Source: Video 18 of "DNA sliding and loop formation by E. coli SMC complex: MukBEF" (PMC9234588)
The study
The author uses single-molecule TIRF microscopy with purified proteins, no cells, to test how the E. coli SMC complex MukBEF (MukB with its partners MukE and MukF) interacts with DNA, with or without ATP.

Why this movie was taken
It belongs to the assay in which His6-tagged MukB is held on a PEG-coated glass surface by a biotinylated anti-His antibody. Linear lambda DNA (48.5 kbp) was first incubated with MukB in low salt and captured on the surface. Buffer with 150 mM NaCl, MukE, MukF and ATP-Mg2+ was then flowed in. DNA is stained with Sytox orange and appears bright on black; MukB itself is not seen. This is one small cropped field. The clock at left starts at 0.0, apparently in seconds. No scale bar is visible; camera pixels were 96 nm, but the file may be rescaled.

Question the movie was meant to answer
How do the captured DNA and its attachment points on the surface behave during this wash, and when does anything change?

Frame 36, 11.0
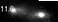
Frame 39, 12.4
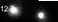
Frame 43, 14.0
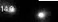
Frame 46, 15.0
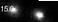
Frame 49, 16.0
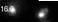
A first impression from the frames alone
The link between the anchors is lost while DNA stays held at both ends. A broad haze still joins the anchors at about 12.0. By about 12.7 the middle is dark, with bright DNA at both anchors, and the gap never closes again. Earlier fades (about 6.7, 8.1, 10.4) recovered within roughly a second. Simple release of one anchor from one intact molecule would leave DNA at only one end. The result therefore needs either a double-strand break or the opening of a bridge between two DNAs, possibly a MukB bridge. A bridge opening under salt, MukEF and ATP would be a real activity of the complex. Light-induced breakage of dye-stained DNA is the less interesting and perhaps likelier alternative.

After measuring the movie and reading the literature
Broken DNA snaps back to its anchors
In this one movie, a DNA strand held at two surface points is lost from the middle within about two frames and leaves DNA at both points; the paper's Figure 4D already labels this event as the DNA breaking and attributes such breaks to the laser, although this movie cannot test the cause.

The observation is right, for one event in one molecule. What the movie cannot test comes first: it has no laser-dose or protein control, so the cause of the break is not shown here.

A fluctuating DNA span joins two fixed bright points for 12 s. Its weakest point never falls below 37 grey levels in frames 1-37; it is 30 in frame 38, 6 in frame 39, 1 in frame 40, and never exceeds 12 again. Frame 38 catches the recoil: a blunt lobe extends from the left anchor, with a near-dark gap before the right one. One frame later it has collapsed onto the left anchor, whose light rises from about 11,900 to 18,700. The right anchor keeps about 13,000 counts until it empties at about 23 s. No strand appears at high gain, and light was not declining beforehand.

Two measurements fit less well. About a third of the crop's light disappears at the break and the right anchor does not brighten, perhaps because DNA left the crop or the lit layer. And the right spot is nearly flat in frames 39-66, so the paper's 'slides out' is not visible as a gradual decay here.

The setting supplied with the movie is wrong. The supplement order and the neighbouring files (mmc17 = S15 plasmid, mmc19 = S17 circle, wide fields fitting S18 and S19) make this file S16: lambda DNA on immobilised MukB that 'breaks, slides through MukB, and releases'. Figure 4D shows the same geometry and sequence, labelled 'lambda DNA breaks' and 'slides out of point 2'. The wash experiment is Fig. 4H, with other molecules. No MukEF-ATP-salt wash is described for S16, so the trigger for the proposed bridge opening is gone.

The reader's logic, that DNA at both ends implies a break or an opened bridge, is sound, and the duller option is the paper's own: laser-induced breaking commonly triggers sliding off tether points. The same sudden recoil to both anchors occurs in 2 of 4 other movies opened: S15 between frames 149 and 150, at the paper's stated break time, and S17 at frames 325-327. In S18 and S19 events were not counted. Light-driven breakage of dye-stained single DNA is known (PMC5561226).

Flow shear or an annealed cohesive end remain possible causes. A MukB junction between two DNAs is not strictly excluded, since MukB is unseen and genomes cannot be counted, but nothing favours it. The finding is real, ordinary and already in the source paper; nothing is left as new.

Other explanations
(1) Opening of a MukB bridge joining two DNAs: about 5%. For: also leaves DNA at both ends; MukB is unseen and genomes uncounted. Against: the salt/MukEF/ATP trigger comes from the wrong caption and neither the S16 caption nor the Fig. 4D legend mentions a wash; the same recoil occurs within single circles in S15 and S17 as the paper describes them. (2) Release of one intact molecule from one anchor: about 1%. Against: the right anchor keeps about 13,000 counts for about 10 s. (3) Bleaching, defocus or the strand leaving the TIRF field: about 2%. For: crop light drops at the event. Against: no prior decline, sharp anchors, visible recoil. (4) Within 'break': flow shear or an annealed cohesive end instead of light; cannot be separated here. The paper assigns a cohesive-end break in S17.

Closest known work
PMC9234588 (opened): the source; same movie, event and reading. Nothing is left as new. PMC5561226 (opened): real-time double-strand breaks in single YOYO-1-stained T4 DNA under illumination, two-step nick mechanism; same kind of event, different dye, DNA in solution, no SMC protein. PMC6881171 (opened): cohesin bridges ruptured by force between DNA segments; analogue of the bridge rival, different protein and method. PMC6868158 (opening of abstract only): intercalating dyes often cause photo-induced DNA breakage. PMC4937444 (opening of abstract only): MukB binds DNA topologically in vitro; no break imaged.

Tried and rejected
Bleaching (no decline before the event); hidden faint strand (gain 6 dark, gap maximum at most 12 after frame 39); drift or repeated frames; earlier transient breaks (gap never below 37 before frame 38); intact release of one end (both anchors bright afterwards). Genome counting from summed light was not attempted: saturation, clock overlay, crop and TIRF depth. A gradual slide-out of the right spot was looked for: slope only -12 per frame on about 13,200 in frames 39-66, so there is no clear gradual decay before frames 67-71; this does not support the paper's word 'slides' in this movie. A persistent-loss detector run on S18 and S19 gave only changed-pixel counts, not event counts, and S18 dims across the whole field late on, so neither is used as a rate. Matching Fig. 4D panels to frames was by eye; figure files are not in the sandbox.

